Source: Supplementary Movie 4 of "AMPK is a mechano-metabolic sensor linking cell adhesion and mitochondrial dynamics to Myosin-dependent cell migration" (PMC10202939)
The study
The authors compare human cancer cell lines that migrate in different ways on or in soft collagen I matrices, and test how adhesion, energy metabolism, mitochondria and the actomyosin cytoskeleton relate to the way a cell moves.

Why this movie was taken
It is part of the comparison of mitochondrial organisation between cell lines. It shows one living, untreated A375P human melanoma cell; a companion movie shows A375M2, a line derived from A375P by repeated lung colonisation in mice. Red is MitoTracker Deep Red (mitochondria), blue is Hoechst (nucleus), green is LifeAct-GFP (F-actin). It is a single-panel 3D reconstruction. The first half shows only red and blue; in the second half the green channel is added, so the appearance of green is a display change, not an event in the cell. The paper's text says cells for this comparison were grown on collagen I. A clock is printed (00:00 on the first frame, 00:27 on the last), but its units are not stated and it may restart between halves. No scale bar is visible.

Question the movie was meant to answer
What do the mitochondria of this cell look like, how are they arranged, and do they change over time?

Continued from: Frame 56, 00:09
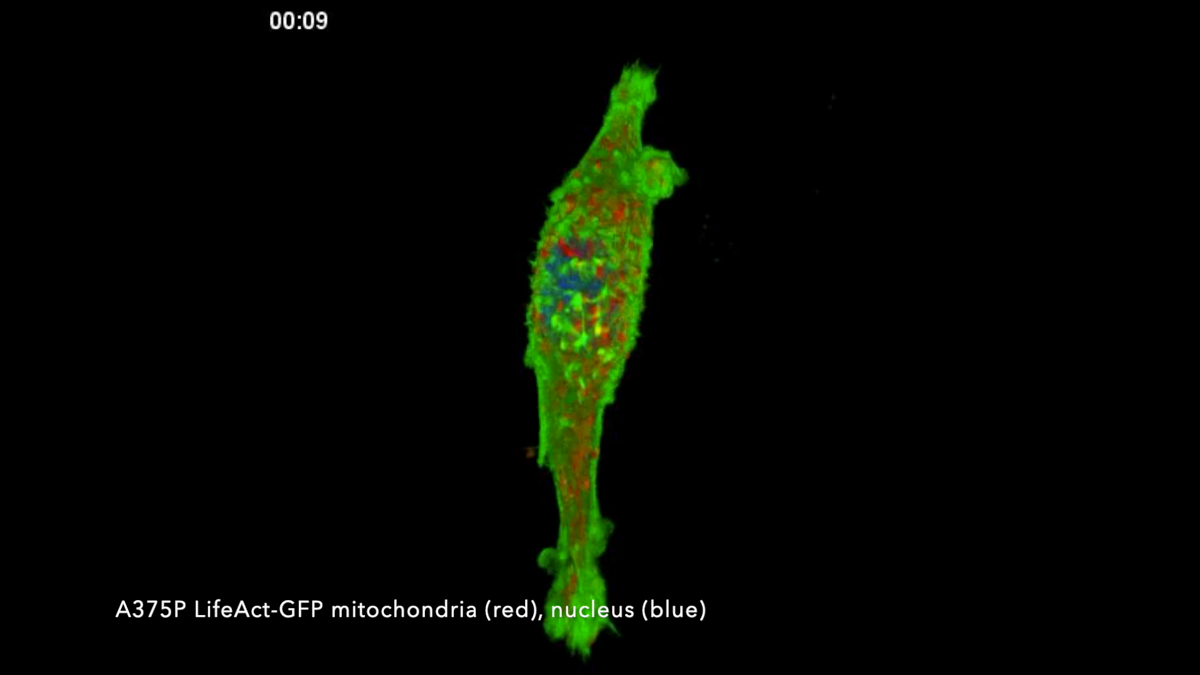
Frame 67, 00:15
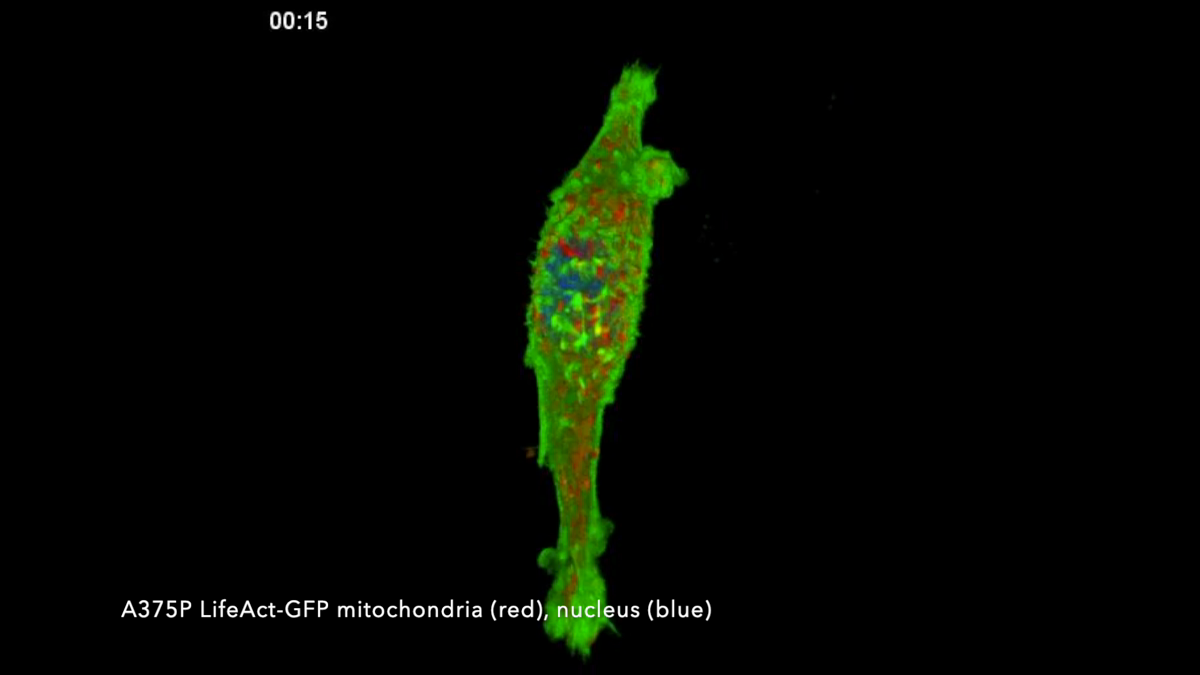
The cell shows no change over this interval: the spiky tips, the bulges beside the foot, the actin ridges and the bent mitochondrial thread at the nuclear edge are all identical from 00:09 to 00:15. The same image has probably been held again, as it was from 00:00 to 00:06, so this says nothing about whether the blebs or mitochondria are stable. The remodelling I described at 00:09 is therefore a difference between two held images, and neither its true duration nor its order of events can be read.

The held image does show that the bulges differ in content. The side cluster contains mitochondrial signal, whereas the small bulges above the foot show little or none. In other cells, new blebs fill with cytosol first and often lack large organelles, so the small bulges may be younger or simply too small for mitochondria to enter, while the side cluster may be longer-lived. Overlap in depth could also place mitochondria there.

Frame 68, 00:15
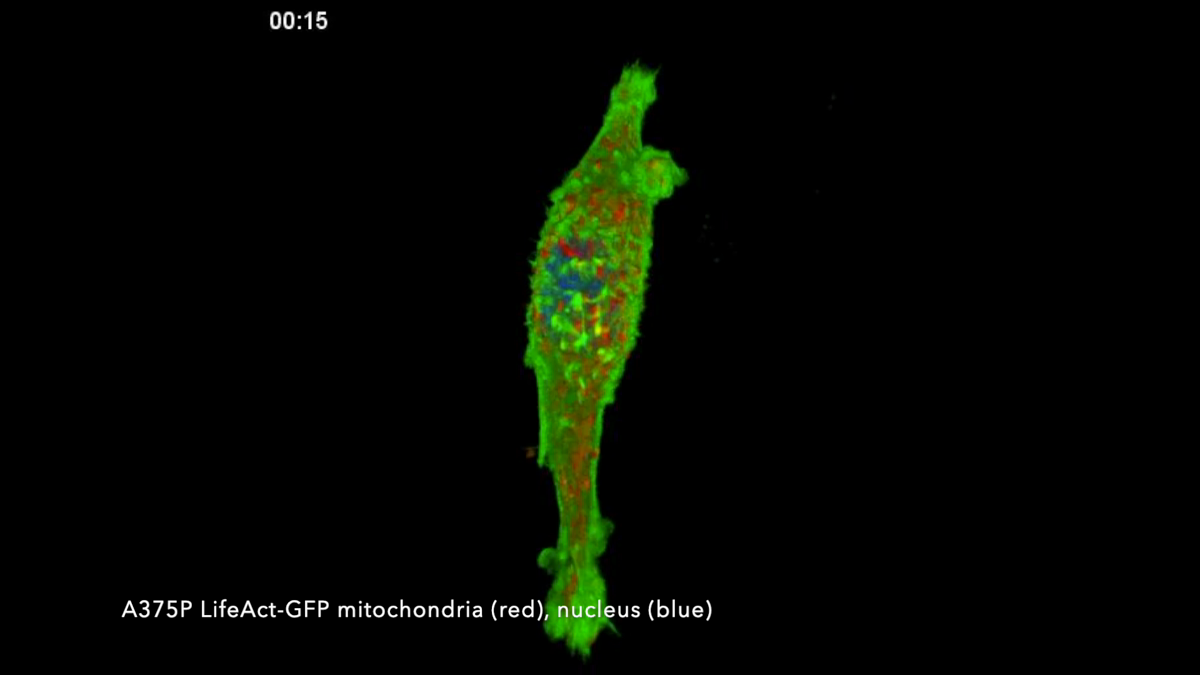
The cell shows no change here, and the clock still reads 00:15, so this is the same held image and not a new time point. The matching actin spikes, bulges, surface ridges and mitochondrial grains therefore give no evidence that bleb turnover has paused or that mitochondria have stopped moving.

The only biological reading is still the arrangement already described: mitochondria crowd the body around the nucleus and continue as a file through the long process, while the tip at the branched end and the surface of the foot are dominated by F-actin. The streak in the foot is probably part of a lasting supply to that actin-rich region, because MitoTracker signal lay in the foot in every first-half image up to 00:24, with a last patch near it at 00:27.

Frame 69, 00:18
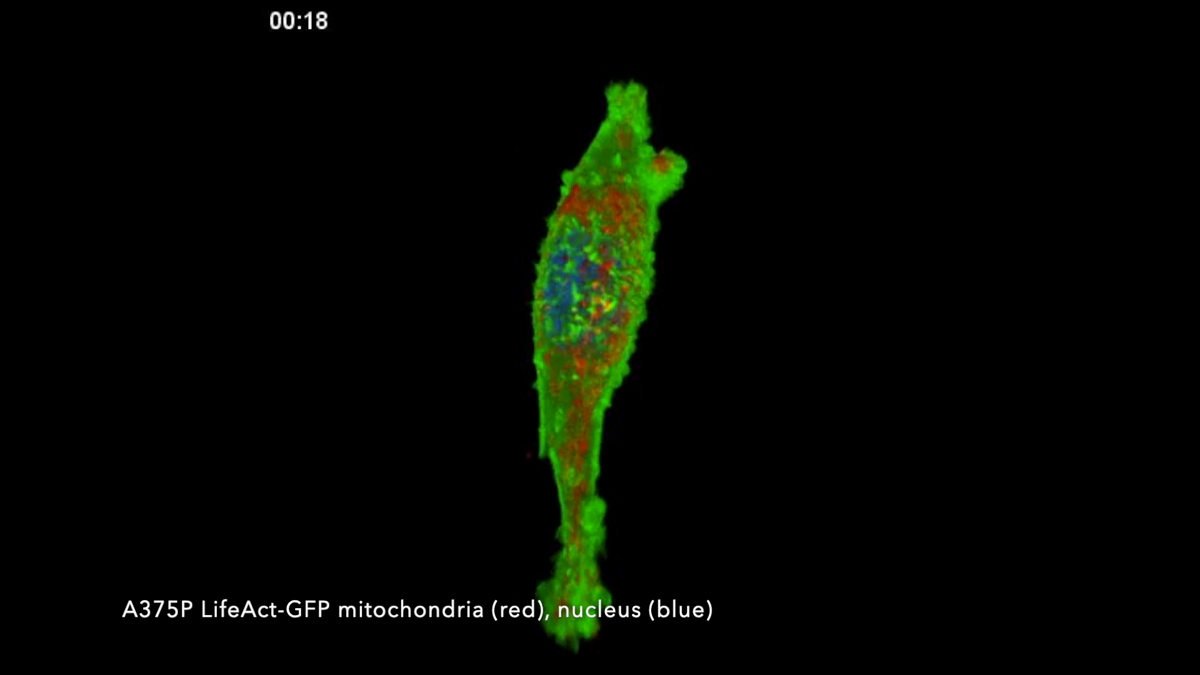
The cell is drawing in its branched-end tip and remodelling blebs around a nearly stationary nucleus. The tip is shorter, blunter and less spiky, while the foot reaches almost as far as before. Local actin disassembly or myosin contraction could shorten the tip; the straight spur stays in place, so adhesion probably still holds there.

One small bulge above the foot has gone, and a larger one now sits nearer the body on the opposite side, as expected from bleb turnover. The side cluster has become a broad-based, round-headed protrusion with mitochondrial signal concentrated in its outer part, so it is more than an empty bleb.

Mitochondria show as a dense band between the nucleus and the branched end, but this need not be regrouping. The red-and-blue view showed that band equally bright in its early and middle images, so the fading of the actin ridges above it has probably unmasked it. The bent thread over the nucleus is gone. Faint mitochondrial signal remains in the foot among the actin, so the streak there has become less distinct without the foot losing its mitochondria. The body-centred arrangement persists.

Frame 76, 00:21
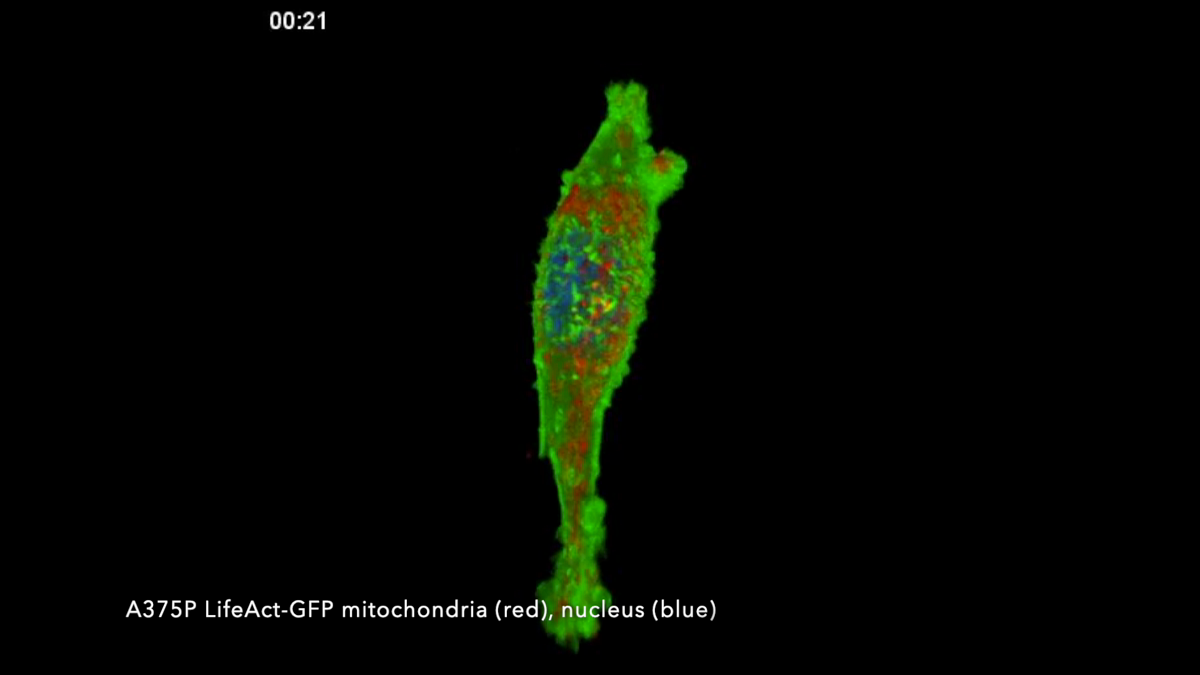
The cell shows no change over this interval: the blunt tip at the branched end, the side protrusion, the bulge near the foot, the actin ridges and every visible mitochondrial grain match 00:18. The same image has been held again, so this is no evidence that tip shortening, bleb turnover or mitochondrial movement has stopped, and the shortening I described at 00:18 cannot be given a speed.

In the held image, mitochondria run as a thinning file through the neck above the foot and continue faintly inside the foot itself. A few mitochondria therefore stay near this actin-rich, probably adhesive end, partly hidden by overlying F-actin. Most of the visible mitochondria are still around the nucleus and along the core of the long process.

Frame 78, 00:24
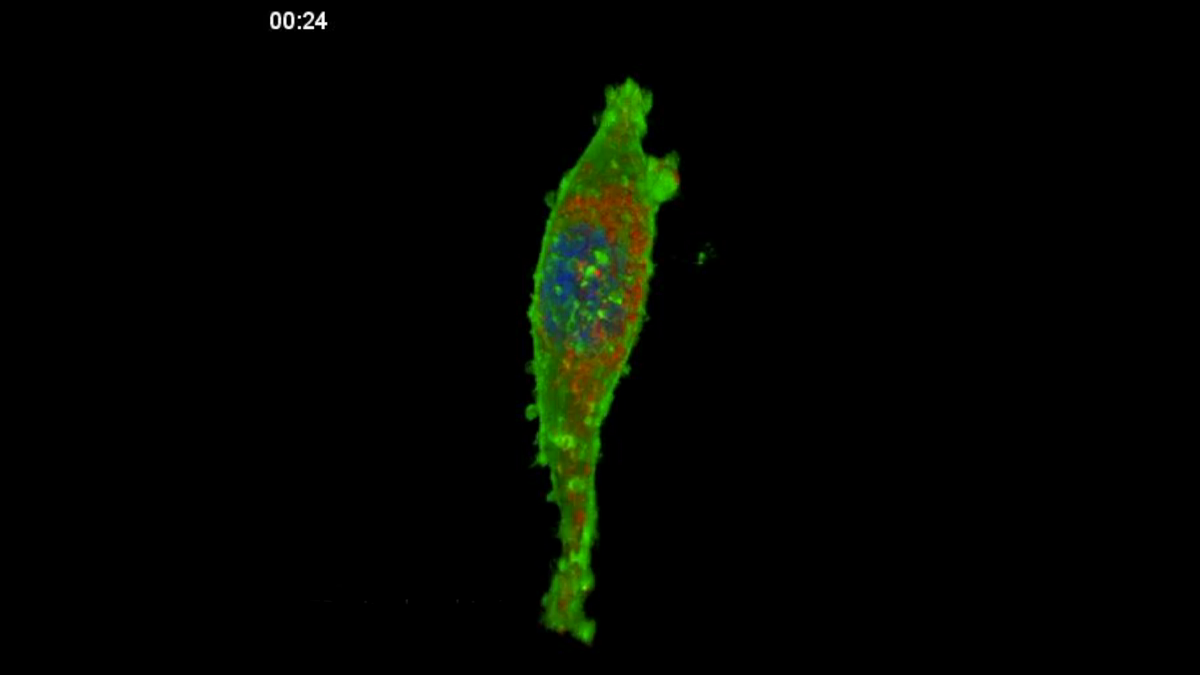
The cell is remodelling its cortex again without migrating: the large bulge near the foot has gone, and small rounded bulges now dot the opposite margin, as expected from bleb turnover. The foot is much narrower but reaches almost as far, so it has probably lost lateral protrusions while its end stays held. The branched-end tip has changed from blunt to pointed with almost no change in reach, so the shortening I noted at 00:18 has paused rather than reversed. The straight spur has become a beaded edge, though its end barely moved, so adhesion may persist there.

Most actin ridges over the nucleus have given way to scattered patches, and small rings sit along the long process, perhaps blebs seen face-on or actin-rich cups. The grains over the nucleus match the bent thread seen at 00:21 in the first half, so this is the same moment. That view shows mitochondria beside the nucleus throughout and a continuous file in the long process. The clear band beside the nucleus is therefore probably unmasking, and the patchy file is broken up by overlying actin. A streak in the foot supports mitochondria remaining there.

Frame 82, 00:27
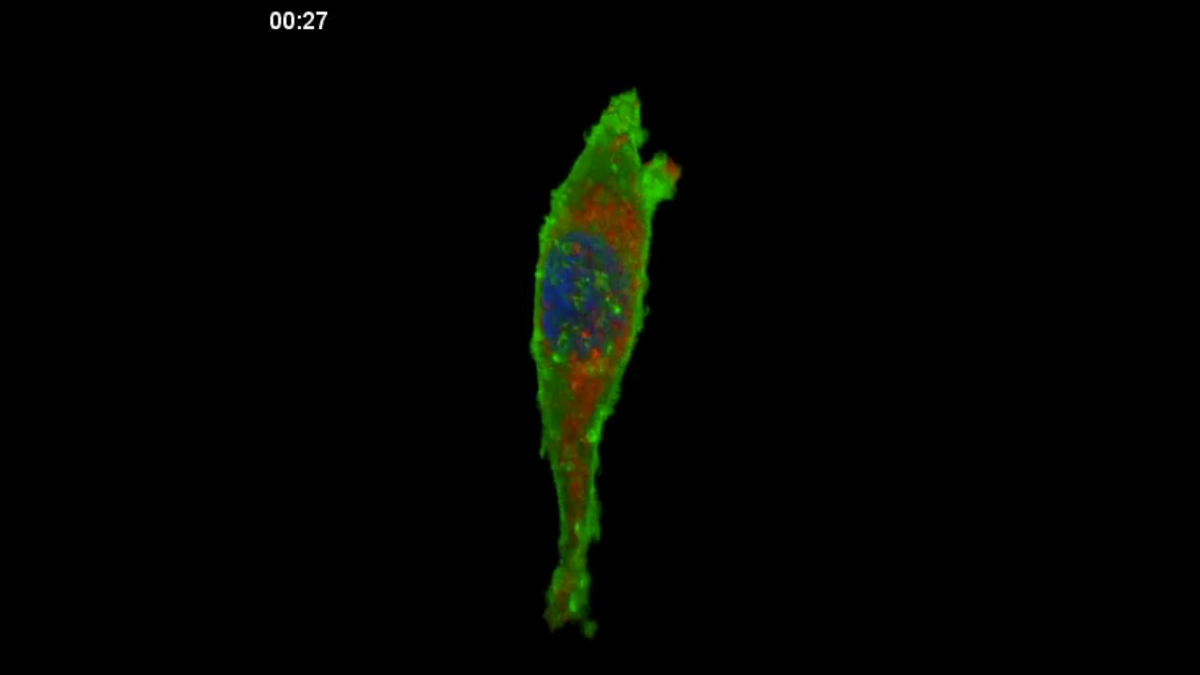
The cell's visible edges become smoother and its ends shorter, without migration. The small bulges along the long process are gone, probably retracted by the actin cortex, and the rings I saw there have also gone. The spur survives only as a thin spike near its old position, which still fits local adhesion. Both tips reach slightly less far, shortening the visible cell by about 3% in this step, and the foot's actin has shrunk, leaving a small knob with only a faint link. Contraction or partial loss of adhesion could explain this. However, the F-actin area has also fallen by about a quarter in the same step, most strongly over the nucleus, so bleaching or loss of the upper layer may have removed some bulges, rings and edges from view.

Actin patches over the nucleus are smaller, exposing more of its outline. Mitochondria lie densely at both nuclear poles and form a continuous file along the long process, with some in the foot and the outer side protrusion. The red-and-blue view ended with a gap in this file, but no complete break appears here, so that gap was probably a thin region below its display threshold. The mitochondria change in local detail but keep a perinuclear, axis-aligned arrangement.

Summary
This A375P cell keeps an elongated, probably collagen-anchored shape while its actin cortex and mitochondrial pattern change locally. Mitochondria crowd around the nucleus and run as a file through the long process, probably along microtubules, between actin-rich margins, and into the foot. This layout could supply ATP to both ends.

The movie holds only eight different images in the first half and five in the second, so rates cannot be read. The second half replays the same recording with LifeAct: its 00:00, 00:09 and 00:24 match 00:00, 00:03 and 00:21 of the first half. In the first half, grains and short threads over the nucleus replace one another. Meanwhile the labelled area falls in every image, by 46% overall, and the nucleus becomes steadily more exposed. A labelled speck off the cell fades out too, so much of this loss is probably bleaching or a depth change. In the second half, rounded bulges appear and vanish between images, which fits bleb turnover. The visible cell shortens by about 9%, more at the branched-end tip than at the foot, and the foot narrows. The nucleus barely moves, so there is no clear migration.

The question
Partly answered. Mitochondria are dense around the nucleus and aligned along the long process. They reach into the foot (first half, 00:00), where actin hides most of them in the overlay, and stop just short of the branched-end tip. Where resolved, they are grains and short threads over the nucleus (00:00, 00:21) and streaks in the process. The authors' legend describes elongated mitochondria forming a network; the streaks fit elongation, but most of the signal is too continuous to tell a fused network from crowded, separate mitochondria. Local detail changes while the overall arrangement persists. I see no consistent trend toward fusion or fission, and individual mitochondria cannot be tracked. In the companion movie, the A375M2 cell is round, covered in ring-like blebs, and packs grainy mitochondria mainly on one side of its nucleus, with no aligned file. With one cell per line, this illustrates the difference but does not establish it.

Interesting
1. Actin ridges and mitochondria over the nucleus both diminish, and total F-actin signal halves by 00:27, leaving a bright actin rim. The cell may be flattening or losing microvilli. However, the MitoTracker-positive speck off the cell fades as well, and the companion cell shows no such sustained decline in MitoTracker, so bleaching, focal drift or clipping of the upper volume in this recording is more likely and could explain some tip and edge changes. Low confidence in a biological cause. Test: full, fixed-range z-stacks with a membrane marker and fiducial beads, plus a low-light control.

2. Bleb-like bulges come and go on an elongated cell with probable adhesions, suggesting both protrusion types coexist. Moderate confidence, since the bulges already change between the first two actin images, before much signal is lost. Test: fast imaging with membrane, myosin and paxillin markers, with and without ROCK inhibition.

3. The side protrusion carries mitochondrial signal in every image, while the small bulges above the foot at 00:09 are empty even without the actin overlay. It may be long-lived enough for mitochondria to enter, or may trap them before shedding. Low to moderate confidence, since depth overlap is possible. Test: a tubulin marker, a photoactivatable mitochondrial marker and high-resolution z-stacks.

